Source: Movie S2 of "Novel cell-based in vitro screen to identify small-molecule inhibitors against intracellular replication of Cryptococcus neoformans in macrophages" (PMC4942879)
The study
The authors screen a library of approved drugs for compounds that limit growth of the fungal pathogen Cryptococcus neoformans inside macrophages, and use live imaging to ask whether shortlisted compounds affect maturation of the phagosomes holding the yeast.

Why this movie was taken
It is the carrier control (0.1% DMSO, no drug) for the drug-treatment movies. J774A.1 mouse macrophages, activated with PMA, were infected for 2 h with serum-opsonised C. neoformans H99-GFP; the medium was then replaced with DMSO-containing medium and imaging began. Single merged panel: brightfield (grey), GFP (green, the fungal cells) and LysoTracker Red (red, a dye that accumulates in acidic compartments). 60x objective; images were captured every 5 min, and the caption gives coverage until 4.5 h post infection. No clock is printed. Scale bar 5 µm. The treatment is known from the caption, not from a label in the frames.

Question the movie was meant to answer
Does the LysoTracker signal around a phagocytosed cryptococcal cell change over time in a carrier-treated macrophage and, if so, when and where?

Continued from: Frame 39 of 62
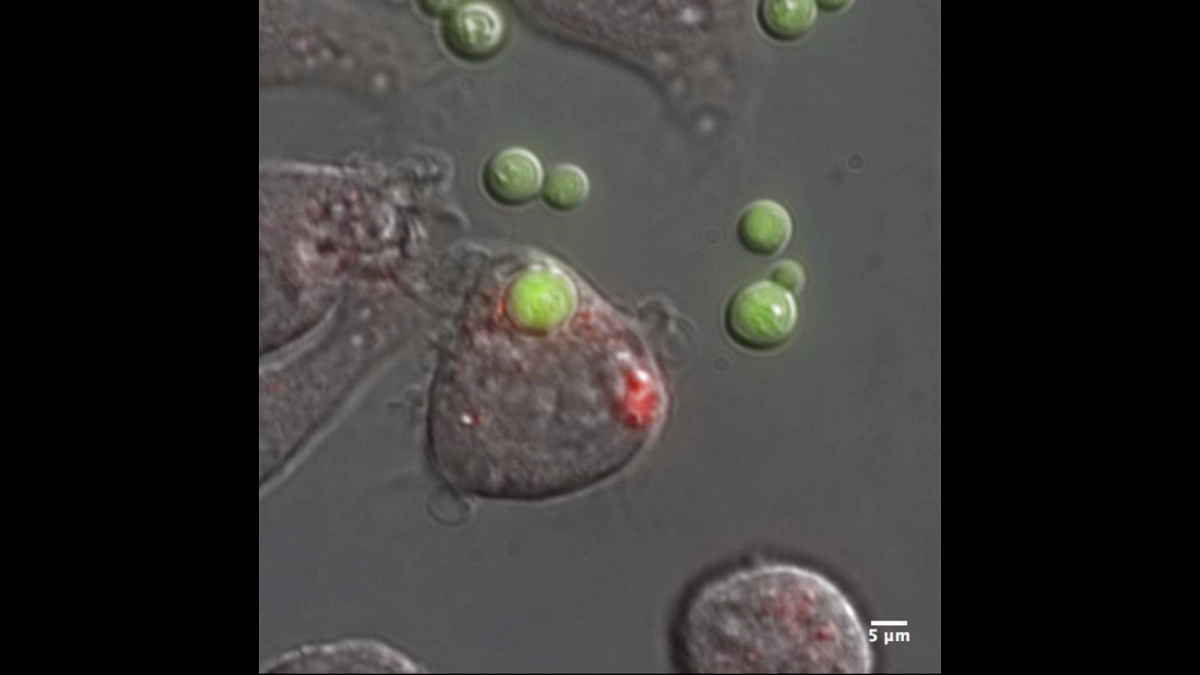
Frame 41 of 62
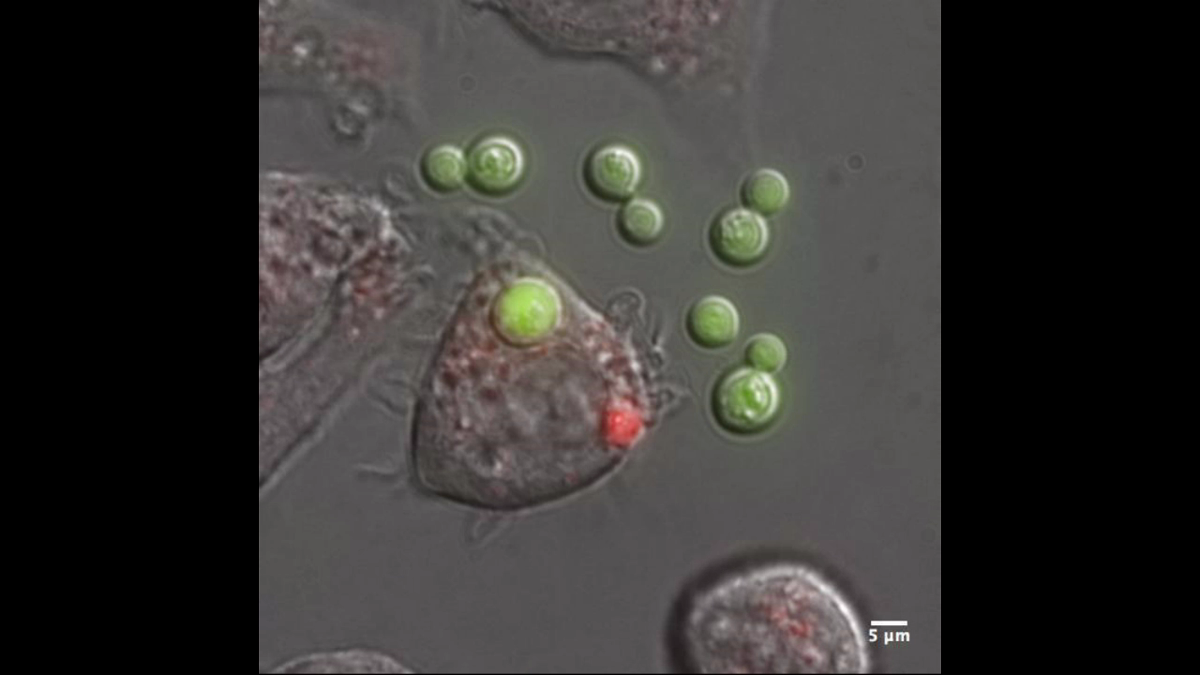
The macrophage is pulling back from another vesicle contact with the yeast, with no sign that its phagosome is acidifying. The LysoTracker-positive crescent on one flank disappears within one imaging interval, leaving faint spots on the yeast's cell-body side and no ring. Many weakly labelled, dark-centred vesicles gather between the phagosome and the probable nucleus. They could be endosomes or less acidic lysosomes, but none visibly joins the phagosome.

The dense acidic body, which had approached the yeast, reverses along the flank and tightens from a lobed form into a small, bright mass. Clustered lysosomes probably packed together, though some may have dispersed into the granular string beside it. That flank becomes fringed with looped ruffles and thin projections, while the neighbour's ruffles reach the phagosome's end and then draw back.

Outside, the second bud keeps enlarging. Its mother and the first daughter drift together despite a visible gap, perhaps held by capsule, which brightfield does not show. The internalised yeast remains unbudded.

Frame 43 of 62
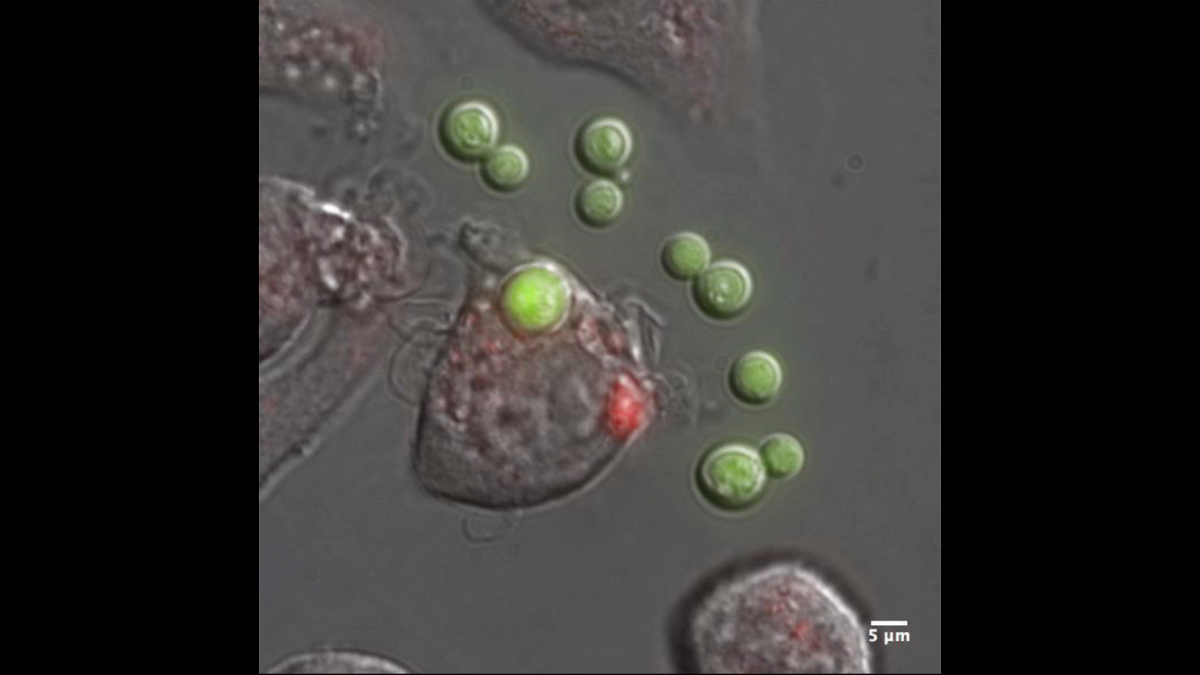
The macrophage is loosening its packed lysosomes, but its phagosome still is not becoming strongly acidic. The dense LysoTracker-positive body stretches along the flank into a larger, uneven mass, undoing its recent tightening and again suggesting a flexible cluster of lysosomes. It shifts about 2–3 µm in much the same direction as the yeast while the broad end of the cell stays put, so reshaping of the cell probably carries both, with little true approach. Between them, the granular string gives way to a few larger, weakly labelled compartments, perhaps fused endosomes or macropinosomes. Only a faint partial border lies on the yeast's cell-body side.

The flank ruffles fold into sheets beside a newly pointed corner, and thin loops spread from the opposite flank, so protrusion remains active without net crawling.

Outside, a tiny bud appears at the junction of another mother–daughter pair, though rotation may have hidden it earlier. The previously followed mother and first daughter move slightly further apart. The internalised yeast remains GFP-positive and unbudded.

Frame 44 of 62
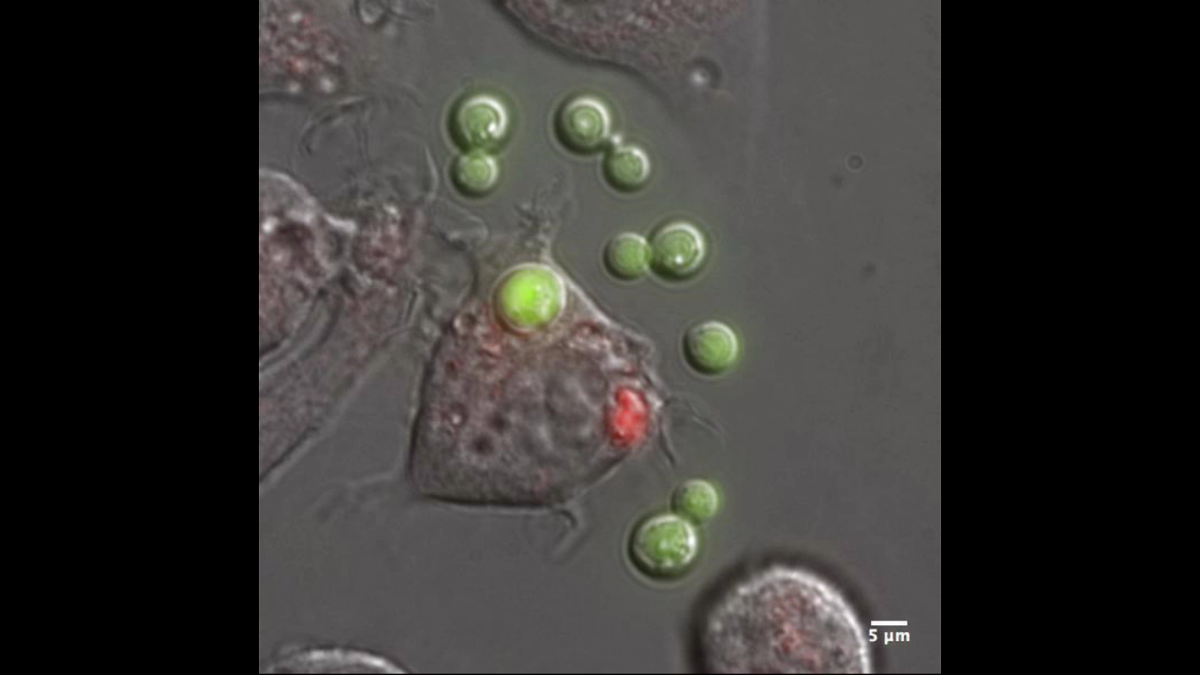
The macrophage is reshaping its edge without bringing the phagosome any closer to strong acidification. Its rounded broad end draws into a straight edge between two corners bearing thin processes, while a forked projection grows beside the dense acidic body. Adhesion at the corners, with contractile tension between them, probably makes the cell angular. The phagosome stays almost in place under a tip that now ends in fine projections.

The dense LysoTracker-positive body also stays put and becomes slightly more sharply bounded, so its lysosomes remain clustered. Weak acidic spots gather on the yeast's cell-body side, more on one flank, but form no ring. The larger compartments along the other flank flatten, perhaps as the cell narrows there.

The neighbour extends broad ruffles toward the phagosome-bearing end. Outside, the tiny bud persists after its pair rotates, supporting true budding. The previously followed mother and first daughter separate widely, roughly doubling their distance, which weakens my suggestion that capsule held them together. The internalised yeast remains GFP-positive and unbudded.

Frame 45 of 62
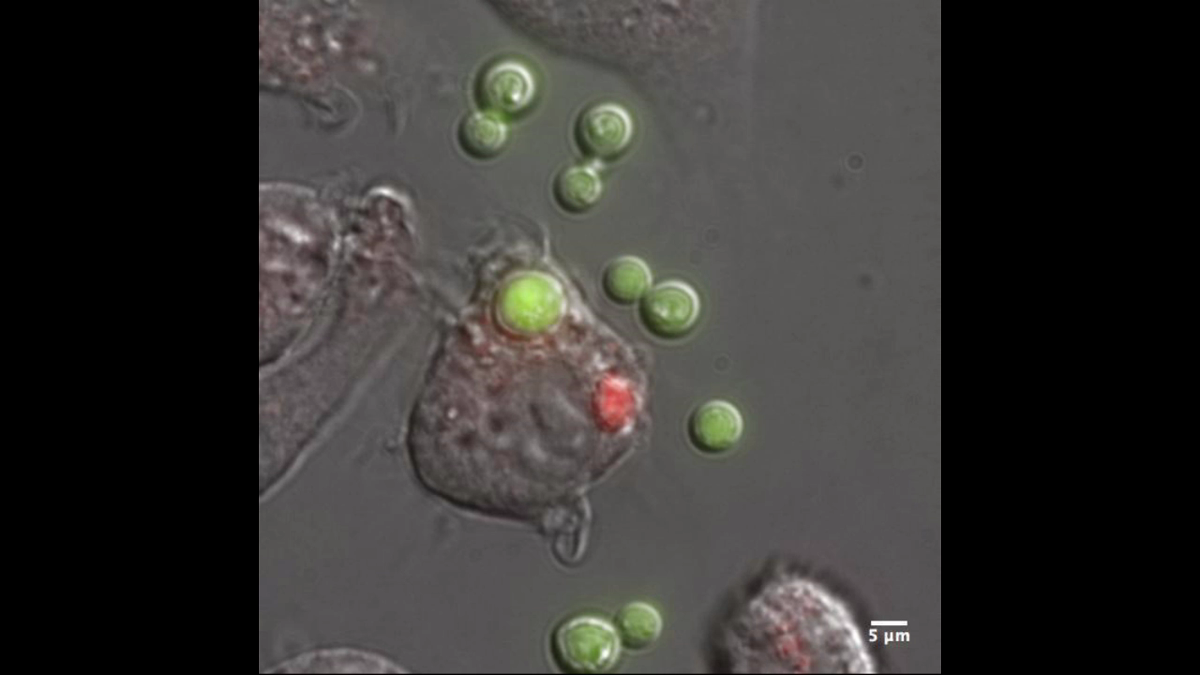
The macrophage is drawing in its edges, which brings its packed lysosomes closer to the yeast without visibly delivering them. The dense LysoTracker-positive body moves about 3 µm inward and now lies roughly 3–4 µm nearer the phagosome, which barely shifts. The adjoining flank pulls in and loses its forked projection, so cortical contraction probably carries much of this movement, perhaps with some microtubule transport. The body stays compact and separate. Weak acidic signal now follows more of the yeast's cell-body border as a thin arc, but small vesicles pressed there could produce it. The opposite border remains unlabelled, so strong acidification is still not evident.

The angular broad end rounds again, suggesting that corner adhesions released; one corner process folds into a loop. The neighbour withdraws its ruffles into a blunt knob, leaving thin strands.

Outside, the tiny bud stays at the mother–daughter junction through another rotation, further supporting true budding. The internalised yeast remains GFP-positive and unbudded.

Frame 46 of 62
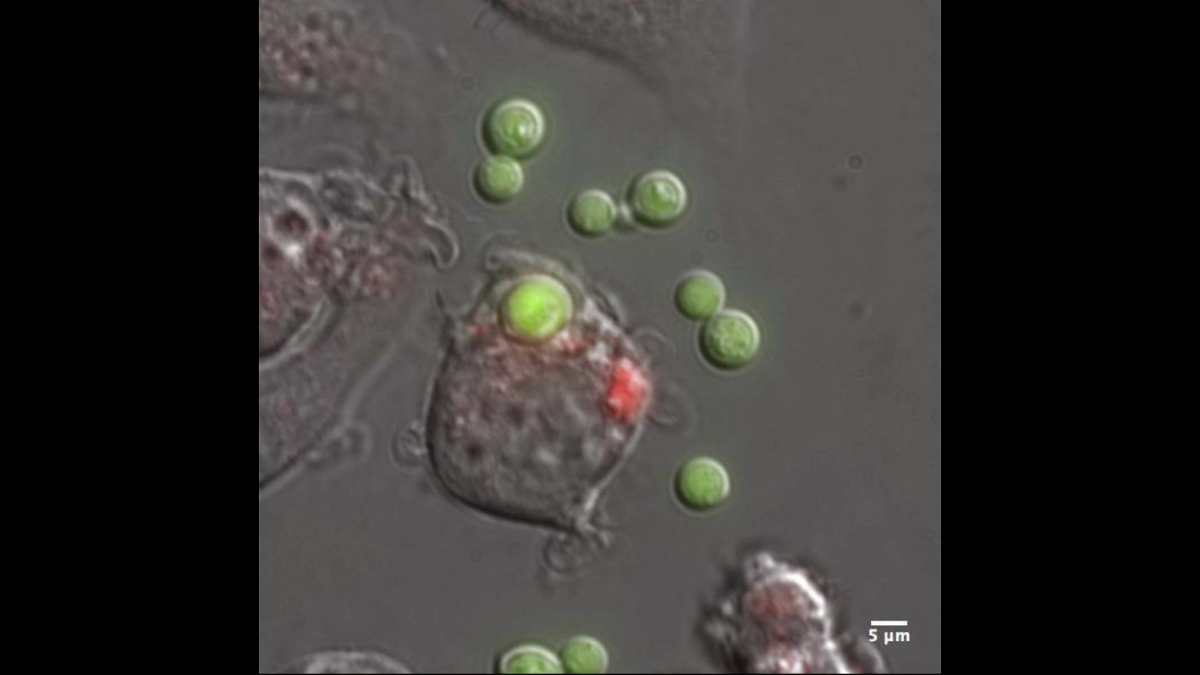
The macrophage's acidic vesicles are separating again beside the yeast, so the thin arc of the previous frame was probably a row of small lysosomes pressed against the phagosome rather than an acidifying lumen. That LysoTracker-positive border has broken into two patches, the stronger on the flank facing the dense acidic body and a weaker one on the opposite flank. The yeast's outer border still has no signal.

The dense body moves about 2 µm outward and becomes irregular as it presses against the flank, again behaving like a deformable lysosome cluster. It ends only about 1 µm nearer the yeast and remains separate. The cell draws in its opposite flank and pulls its broad end into a point with looped ruffles, so contraction may be squeezing the body aside. Over the phagosome, fine projections give way to a broad membrane veil, while the ruffling neighbour turns its knob back into ruffles.

The other neighbour, which had retracted and rounded up earlier, breaks within 5 min into blebbing lobes, with a second rounded body beside the first. This could be cytokinesis at the end of mitosis or the start of cell death.

Outside, the tiny bud stays between mother and daughter through another rotation and looks slightly larger. The internalised yeast remains GFP-positive and unbudded.

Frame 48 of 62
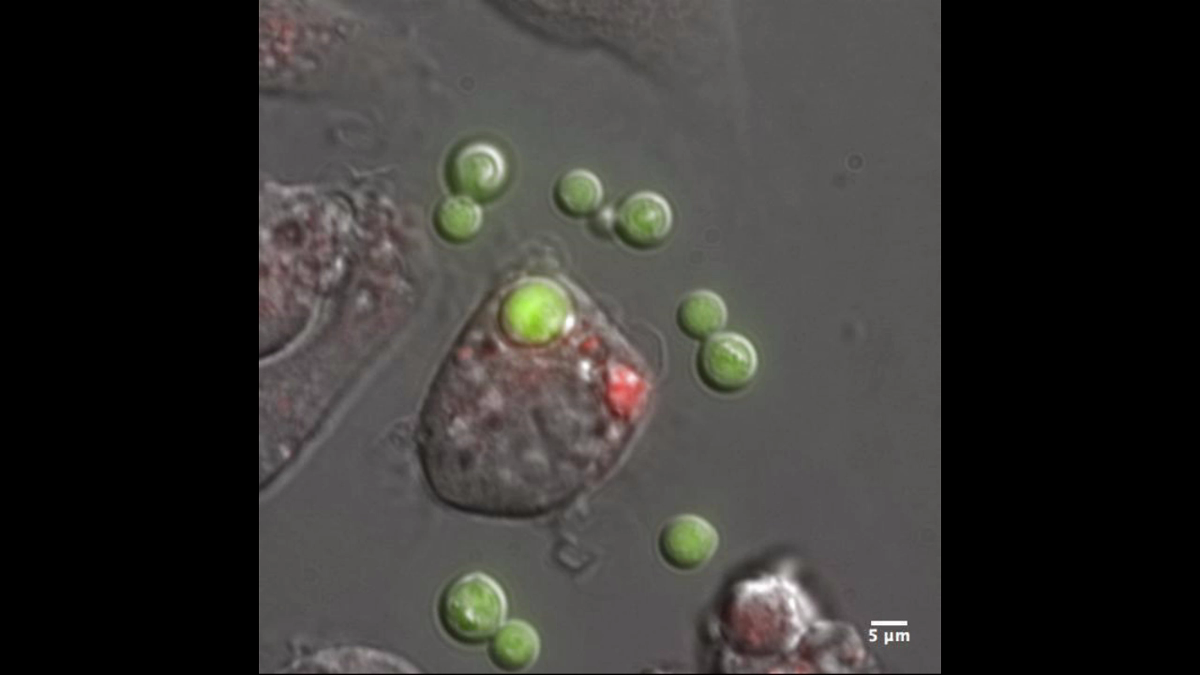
The macrophage is detaching acidic vesicles from the yeast again, leaving its phagosome without a strongly acidic rim. The stronger LysoTracker-positive patch gives way to a rounded compartment about 2 µm across, between the yeast and the dense body. The patch on the opposite flank dwindles to a separate spot. Small lysosomes may have clustered or fused there, but no fusion is visible. The yeast and dense body barely move, so this rearrangement probably reflects vesicle traffic more than cell reshaping, though focus may contribute.

The cell withdraws its pointed broad end into a smooth curve, leaving folded membrane trailing outside, while the veil over the phagosome shrinks to a small tuft. The ruffling neighbour pulls its front back about 6 µm. The blebbing neighbour now shows at least two rounded bodies, each with LysoTracker-positive vesicles, which fits cytokinesis better than simple shrinkage, although a dying cell could also fragment.

Outside, the tiny bud has clearly enlarged between mother and daughter, confirming growth. A drifting single yeast and the mother of another pair each show a slight point, possibly early bud emergence. The internalised yeast remains GFP-positive and unbudded.

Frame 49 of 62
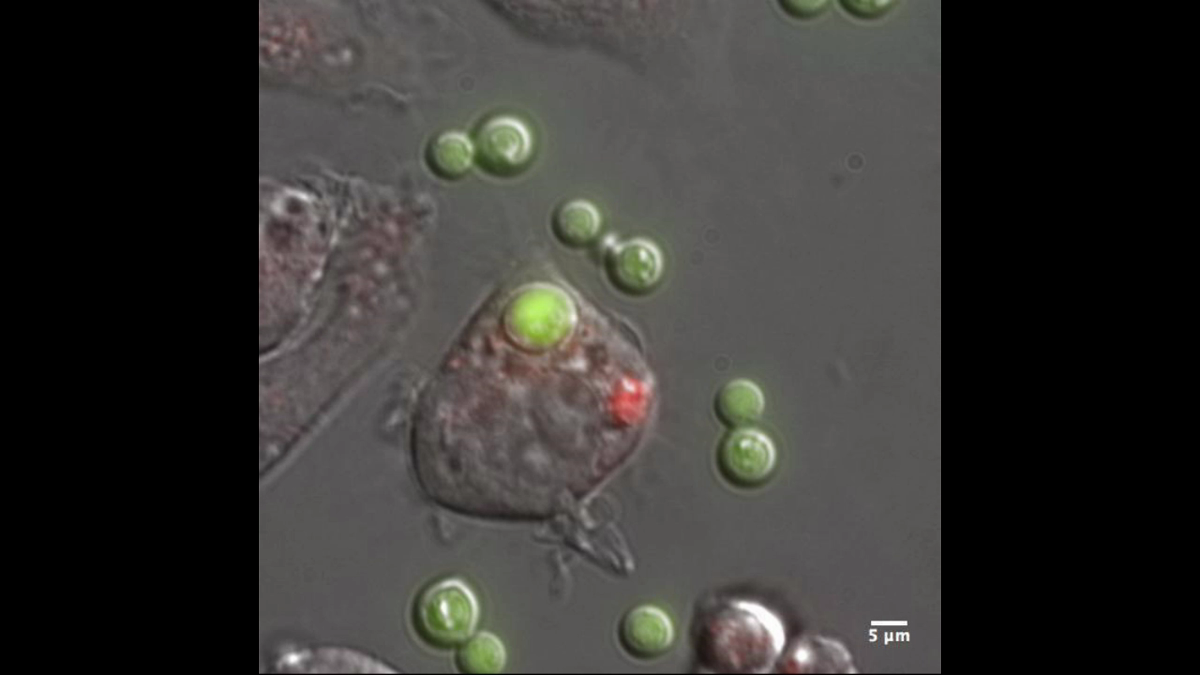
The macrophage is dispersing the acidic compartments beside its phagosome again, so the latest cluster did not mature into a strongly acidic rim. The rounded LysoTracker-positive compartment between the yeast and the dense body is gone, and weak, granular signal now spreads across the yeast's cell-body side. A loose cluster of lysosomes breaking up would explain this better than a stable fused organelle, though a focus change could also hide it. The dense body shrinks slightly and shifts only about 1 µm, with no visible transfer to the almost stationary yeast.

At the broad end, the cell pushes out folded, pointed membrane sheets reaching about 10 µm, probably by local actin assembly. The loop on the dense body's flank draws in, and the phagosome's tuft flattens. The cell body does not follow, so this is ruffling without migration.

The blebbing neighbour has smoothed into two separate spheres that still touch, with few blebs left. Cytokinesis is now the likelier reading, although the chromosomes are unlabelled.

Outside, the small bud persists, but the drifting single yeast now looks round, leaving its suspected bud unsupported unless rotation hides it. The internalised yeast remains GFP-positive and unbudded.

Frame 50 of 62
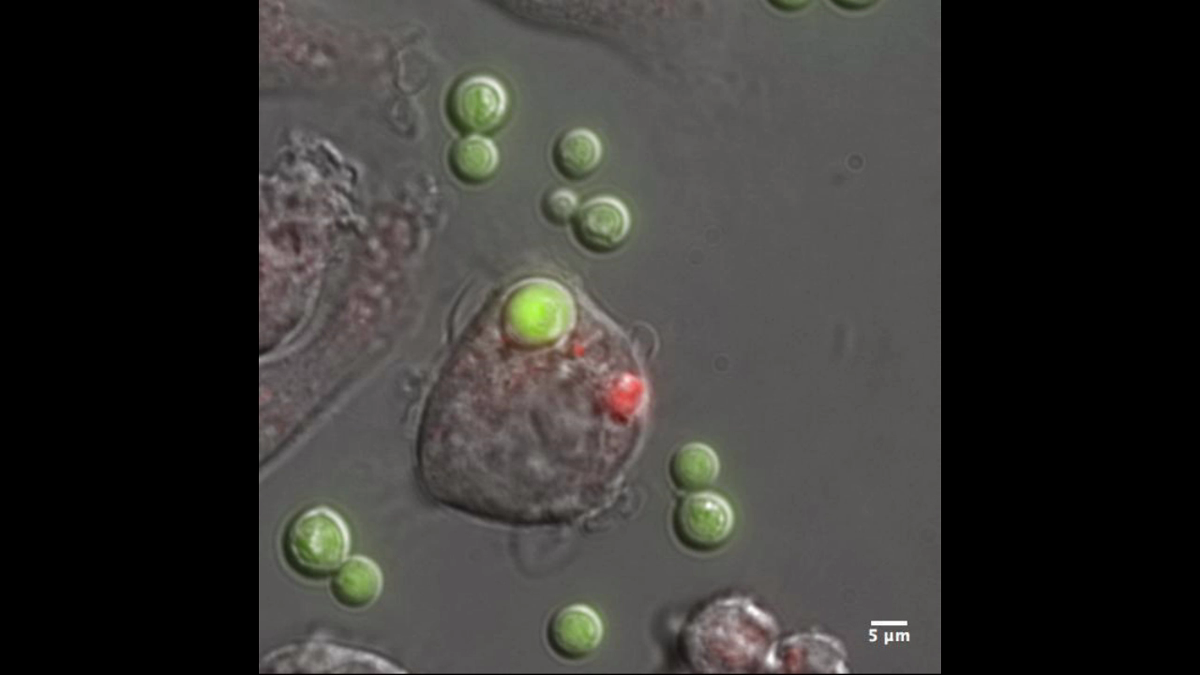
The macrophage is bringing a discrete acidic vesicle close to its phagosome again, still without acidifying the phagosome itself. The granular LysoTracker signal on the yeast's cell-body side sharpens into one bright spot, about 1 µm across, on the side facing the dense body, with only a faint trace on the opposite flank. A lysosome arriving or a few small ones clustering could explain this, as could a vesicle entering focus. The yeast and dense body move less than 1 µm and remain separate, so no transfer from that body is shown.

The broad end abandons its long pointed sheets, leaving crumpled folds and a thin membrane loop, while loops spread from both flanks. Such turnover within 5 min fits local actin assembly and collapse without migration.

Outside, the small bud now looks larger and round beside its mother, no longer in line with the earlier daughter; growth is likely, though rotation exaggerates it. A tiny point at another pair's junction may be a new bud. The internalised yeast remains GFP-positive and unbudded.

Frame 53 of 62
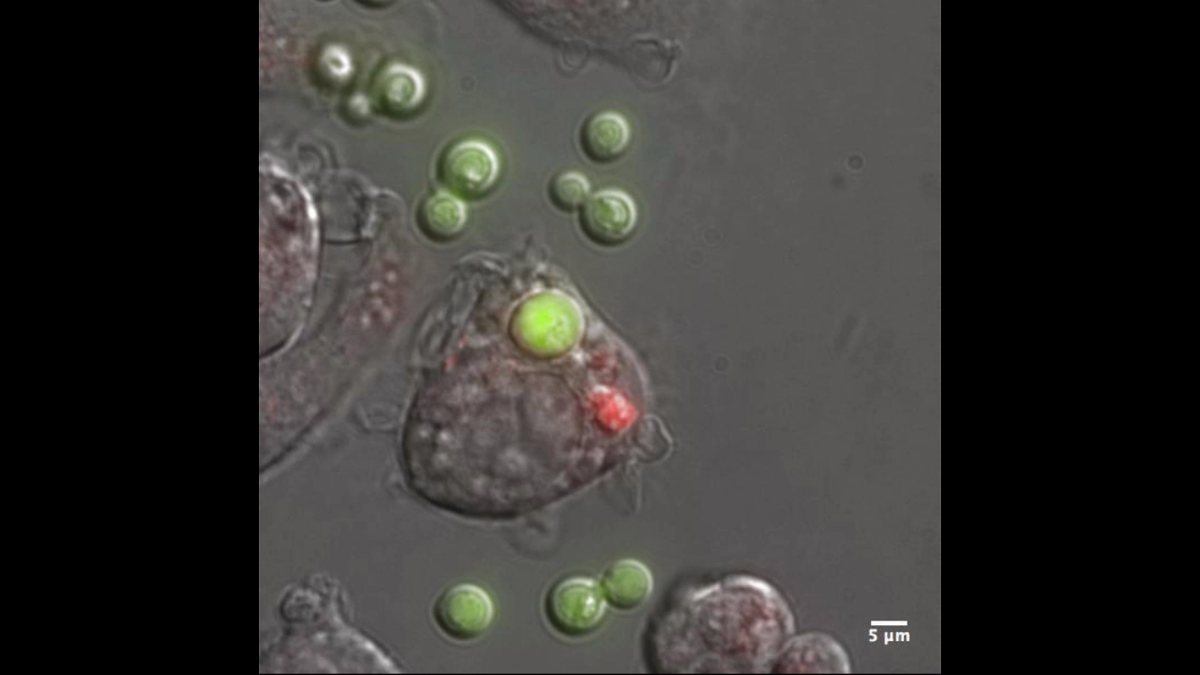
The macrophage is again dispersing the acidic vesicles beside its phagosome and has still not made it strongly acidic. The bright spot by the yeast gives way to weak strings along its cell-body side. LysoTracker signal then collects in a dim, loose cluster between the yeast and the dense body, with a few specks on the opposite flank. A lysosome cluster breaking up and moving away would explain this, though focus may contribute.

The dense body becomes granular and moves about 2 µm inward, ending roughly 2 µm nearer the yeast but still separate. The yeast also sinks about 2 µm inward as ruffles build over it into a folded, vesicle-rich cap. Actin assembly there is probably extending the edge, while cell reshaping carries the phagosome inward. Pale vesicles in the cap and broad end could be macropinosomes.

Outside, the small bud enlarges further, still attached to its mother. The point at the other pair's junction persists at first, but is unresolved after rotation. The internalised yeast remains GFP-positive and unbudded.

